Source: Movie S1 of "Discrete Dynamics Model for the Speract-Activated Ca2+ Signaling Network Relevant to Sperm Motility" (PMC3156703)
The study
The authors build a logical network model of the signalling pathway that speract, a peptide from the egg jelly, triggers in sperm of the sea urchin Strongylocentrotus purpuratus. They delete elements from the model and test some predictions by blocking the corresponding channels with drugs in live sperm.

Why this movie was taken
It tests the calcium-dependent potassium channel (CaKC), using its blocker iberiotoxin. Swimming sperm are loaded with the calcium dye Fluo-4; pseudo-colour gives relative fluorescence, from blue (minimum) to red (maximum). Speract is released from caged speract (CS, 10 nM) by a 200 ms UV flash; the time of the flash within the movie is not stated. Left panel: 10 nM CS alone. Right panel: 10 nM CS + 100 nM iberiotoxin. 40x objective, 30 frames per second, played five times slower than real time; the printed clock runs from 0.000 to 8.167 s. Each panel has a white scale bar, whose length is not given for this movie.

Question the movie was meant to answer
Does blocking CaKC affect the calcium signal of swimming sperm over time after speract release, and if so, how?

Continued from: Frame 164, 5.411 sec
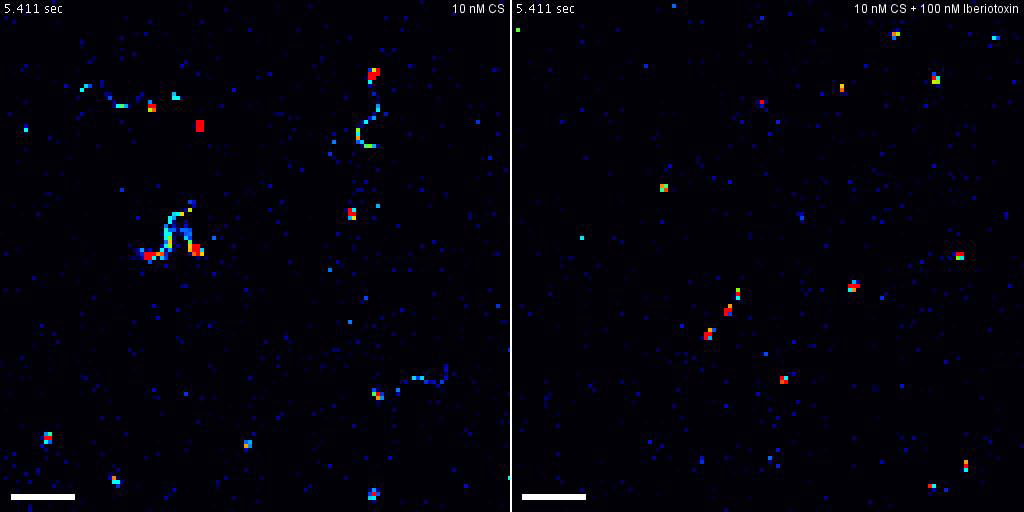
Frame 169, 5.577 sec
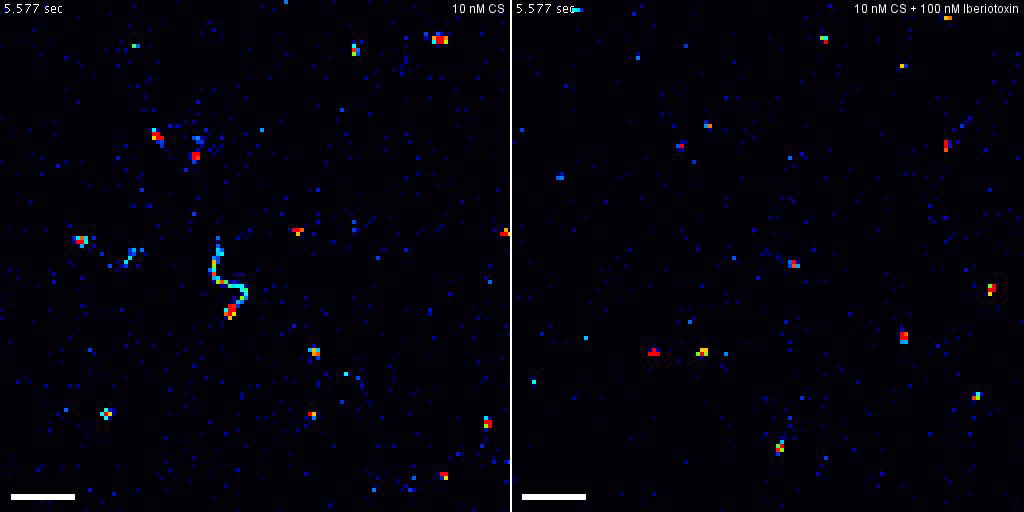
The third control burst is waning, and the two neighbours that fired almost together now part company. As they separate, each flagellum can be followed on its own. One sperm runs about a scale bar on a shallow, even wave while its Fluo-4 signal thins to a short fragment. The other keeps a nearly continuous signal through 5.577 s and veers through a large angle, forming a new deep bend near its head. Similar onset but different recovery suggests that each cell sets its own balance of channel closure, repolarization and calcium removal; sustained calcium here probably maintains the asymmetric beating.

Three other control flagella fade at different moments: one by about 5.48 s, the other two by about 5.54 s, including that of the cell last seen turning, which runs on. A brief flagellar signal at the field edge from 5.51 s shows that entry has not stopped everywhere.

Treated sperm keep moving, still without a clearly lit flagellum, so the failure to repeat calcium pulses under CaKC block persists.

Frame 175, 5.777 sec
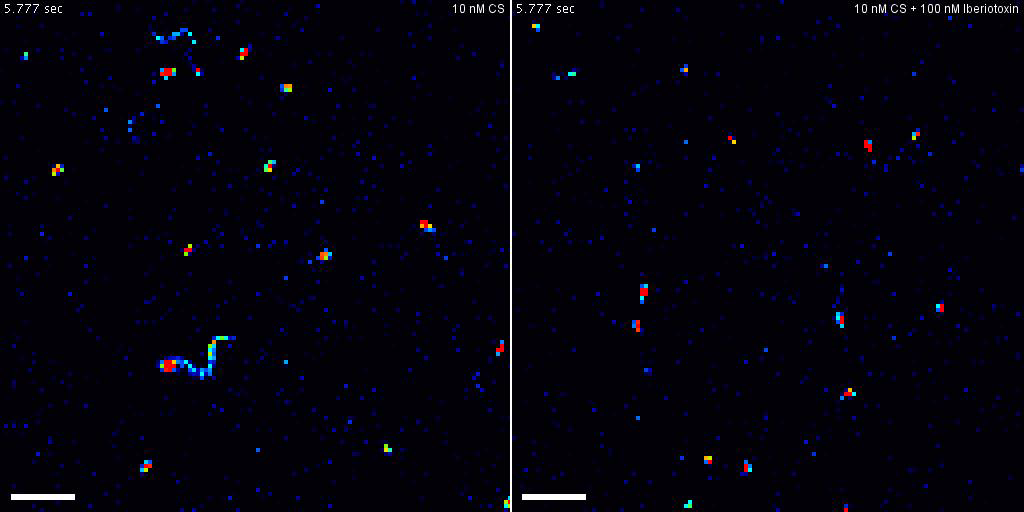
Calcium stays high in one of the two control neighbours, whose flagellum has now been lit for about half a second, while its former partner's last fragment is gone by 5.64 s. The lit sperm curves through nearly 90° and advances more than a scale bar as bends pass along its flagellum. Signal near the head thins only at 5.777 s, so entry has probably offset removal until now. High calcium has therefore not kept it turning in place.

Calcium entry also restarts in another control cell: from 5.64 s its flagellum grows from a short hook to a thin, complete wave as it turns sharply.

Two treated sperm now answer, late in the control burst. One flagellum lights at 5.64 s, thins by 5.71 s and is gone by 5.777 s, with the cell still following a curved path. In the other, only a short segment next to the head lights at 5.64 s and then weakens. With CaKC blocked, calcium channels can still open, but these pulses are late, brief and weak, as poorer repriming would predict.

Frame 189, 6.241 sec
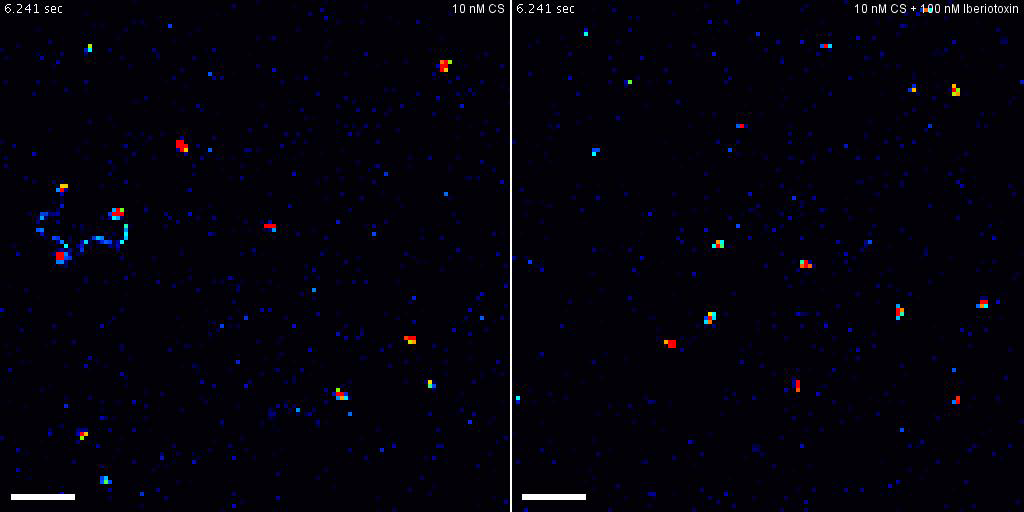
Control sperm finish the third burst, and calcium entry then restarts in a few cells. The long-lit sperm keeps a nearly complete flagellar signal at 5.84 s, on a more even wave, but only a faint fragment remains by 5.94 s and none by 6.01 s. Removal has finally overtaken entry after about 0.6 s. The cell runs more than a scale bar along a gently curved path, and its head stays bright, so either calcium clears more slowly there or the head simply holds more dye. The flagellum that relit at 5.64 s also breaks up and fades by about 6.01 s.

Another control cell shows a faint flagellar hook at 5.94 s, then a bright curved flagellum from 6.01 s. It crosses the path of the long-lit sperm, and by 6.24 s the signals overlap, with a separate curved flagellum beside them and a faint one across the field. The timing fits a smaller fourth burst, about 0.9 s after the third; the long-lit sperm is probably joining it.

Treated sperm show at most a faint fragment at 5.84 s while continuing to swim, so repetition remains poor with CaKC blocked.

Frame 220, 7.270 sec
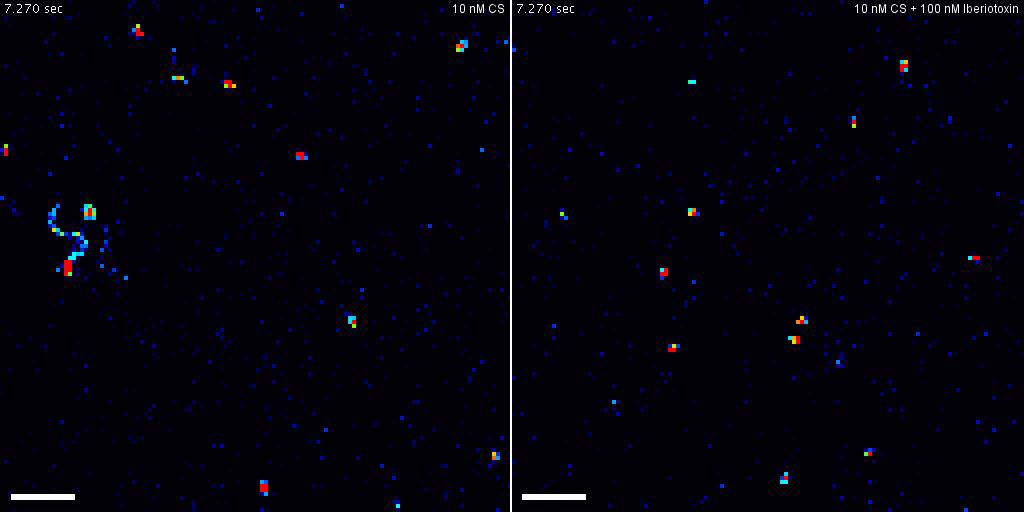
Control sperm complete a fourth burst of calcium entry, fall quiet, then fire again, about 3.7 s after the flash. Three flagella are lit at 6.41 s. The brightest is very probably the long-lit sperm of the third burst, relighting from about 6.27 s, some 1 s after its previous onset. It swings its heading through about 90° by 6.61 s with the flagellum still lit, dims by 6.71 s, then runs with only its head bright. At 6.77 s no clear flagellum remains, yet by 6.94 s another cell's is strongly lit and several others are weaker. The same bright-headed sperm skirts the field edge in the dark and relights at about 7.1 s; at 7.27 s it is deeply bent beside a neighbour with faint fragments. Pulses returning in one cell every 0.7–1 s imply that control sperm still reprime their calcium channels, although path crossings leave some doubt about identity.

One treated sperm shows a short flagellar signal around 6.41 s, fading to a trail by about 6.54 s. At most a faint trail near 7.14 s answers the fifth burst, although heads keep moving. CaKC block thus continues to leave swimming intact but calcium pulses rare, probably through incomplete repolarization.

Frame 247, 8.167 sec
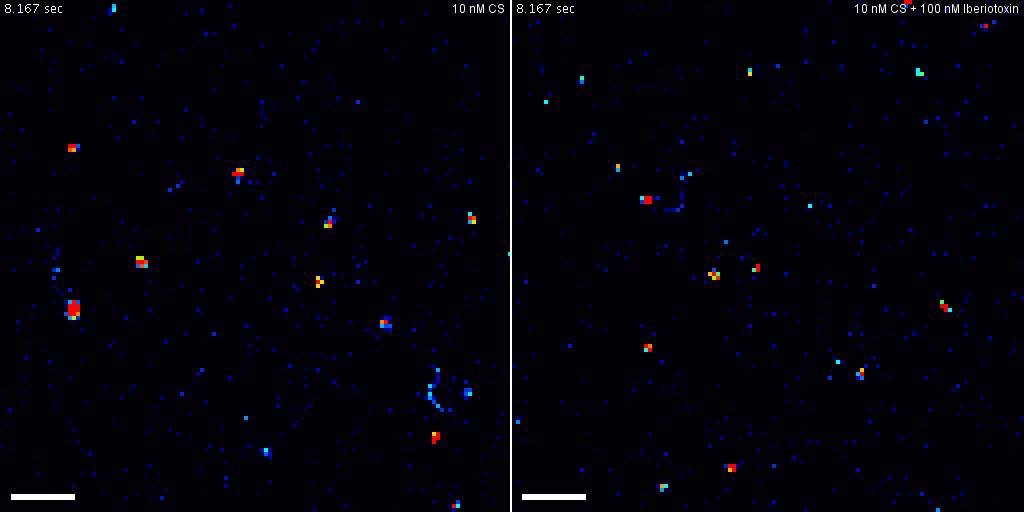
Calcium entry declines in control sperm, while in the treated population it persists weakly in one cell. The fifth control burst ends quickly: two partly lit flagella at 7.44 s are gone by 7.57 s. Only a faint trail follows one head around 7.87 s, then a curved flagellum lights from about 8.10 s beside another cell's faint trail. Pulsing has become sparse, perhaps as cGMP falls or speract receptors adapt; in other work too, successive spikes usually weaken and spread apart [PMC7067495].

Among treated sperm, a faint flagellar arc at 7.70 s is followed by one dimly lit flagellum that can be traced in nearly every frame from 7.80 s to the end, as its cell curves steadily without a run. CaKC block therefore does not abolish late calcium entry, and here the signal is weak but prolonged. The sperm near the field edge has kept circling in about 0.6 s since before the flash and never shows a lit flagellum.

Across the movie, treated sperm keep swimming but show fewer, dimmer and less repeated flagellar calcium signals; after the flash their total lit flagellar area is roughly a tenth of the control's. That supports CaKC as repolarizing feedback that helps calcium channels reopen, though membrane potential was not measured and only a few cells could be followed.

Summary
Sea urchin sperm convert speract into pulses of flagellar calcium that alter their steering. From other work, speract raises cGMP, potassium efflux hyperpolarizes the cell, and the following depolarization opens calcium channels [PMC5484689].

Until 3.0 s both populations mostly circled, in about 0.6–0.85 s per loop, with calcium signal only in the heads. The uncaging flash saturates both fields from 3.02 to 3.22 s. From 3.52 s, control sperm lit up along their flagella, often turning sharply and then running on straighter paths as Fluo-4 fell, although some runs began while calcium was still high. Control flagella lit in recurring bursts, strongest around 3.8, 4.65, 5.35, 6.4 and 7.1 s, with sparse signal by 8.17 s. One control sperm can be followed, with some crossings, through all five bursts, its pulses starting 0.7–1 s apart. Treated sperm answered in fewer cells and with mostly dim signals, yet kept swimming. Calcium opening CaKC probably repolarizes the membrane and readies calcium channels to reopen; iberiotoxin weakens that reset, probably leaving other channels to support occasional pulses.

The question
Largely yes for the population, partly for single cells. Blocking CaKC makes flagellar calcium signals fewer, weaker and less often repeated, without abolishing them. After the flash the treated field shows roughly a tenth of the control's lit flagellar area, although it holds slightly more sperm, and this holds at all four brightness cut-offs tried. The first opening is not clearly delayed: the first treated flagellum lights at 3.69 s, within the control onsets. One treated sperm circles to the end without a visible response. In the companion single-cell clip of these conditions, the first pulse comes about 0.4 s after the flash in both sperm, but the control lights again at about 1.8, 2.4 and 3 s and the treated sperm only once more, weakly, at about 2.1 s. Later work reports that iberiotoxin lengthened the interval between calcium peaks and seemed to lower average calcium [PMC5484689], which agrees. One small field per condition, cells leaving focus, a display floor that hides weak signals, and unmeasured voltage limit this. The movie does not show the mechanism: in models, either calcium channels with a BK-type CaKC or CatSper with a proton exchanger can generate such trains [PMC7067495].

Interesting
1. Control pulses recur in single cells every 0.7–1 s, close to their 0.7–0.85 s pre-flash circling time. Each loop might resample an uneven speract field, or the match may be coincidence. Confidence is low. Uncage uniformly over tethered and free sperm, and compare pulse intervals with loop times.

2. Heads often look brighter after the flash in both populations, but two treated sperm followed for seconds without a clear flagellar response kept a steady head signal. Head calcium may rise only in cells whose flagella admit calcium. Confidence is low, because one of these heads is near the top of the display range. Track head and flagellar signals separately in immobilized cells, with a ratiometric dye and no-flash controls.

3. Two control neighbours lit together around 5.3 s, but one lost its signal by 5.64 s while the other stayed lit until about 5.9 s. The longer-lit cell then fired again about 1 s after its earlier onset, so a long pulse does not prevent a reset. Sperm may differ in calcium removal or channel closure. I am fairly sure of the divergence, less of its cause. Repeat uncaging on single cells, measure decay, and inhibit pumps or exchangers.

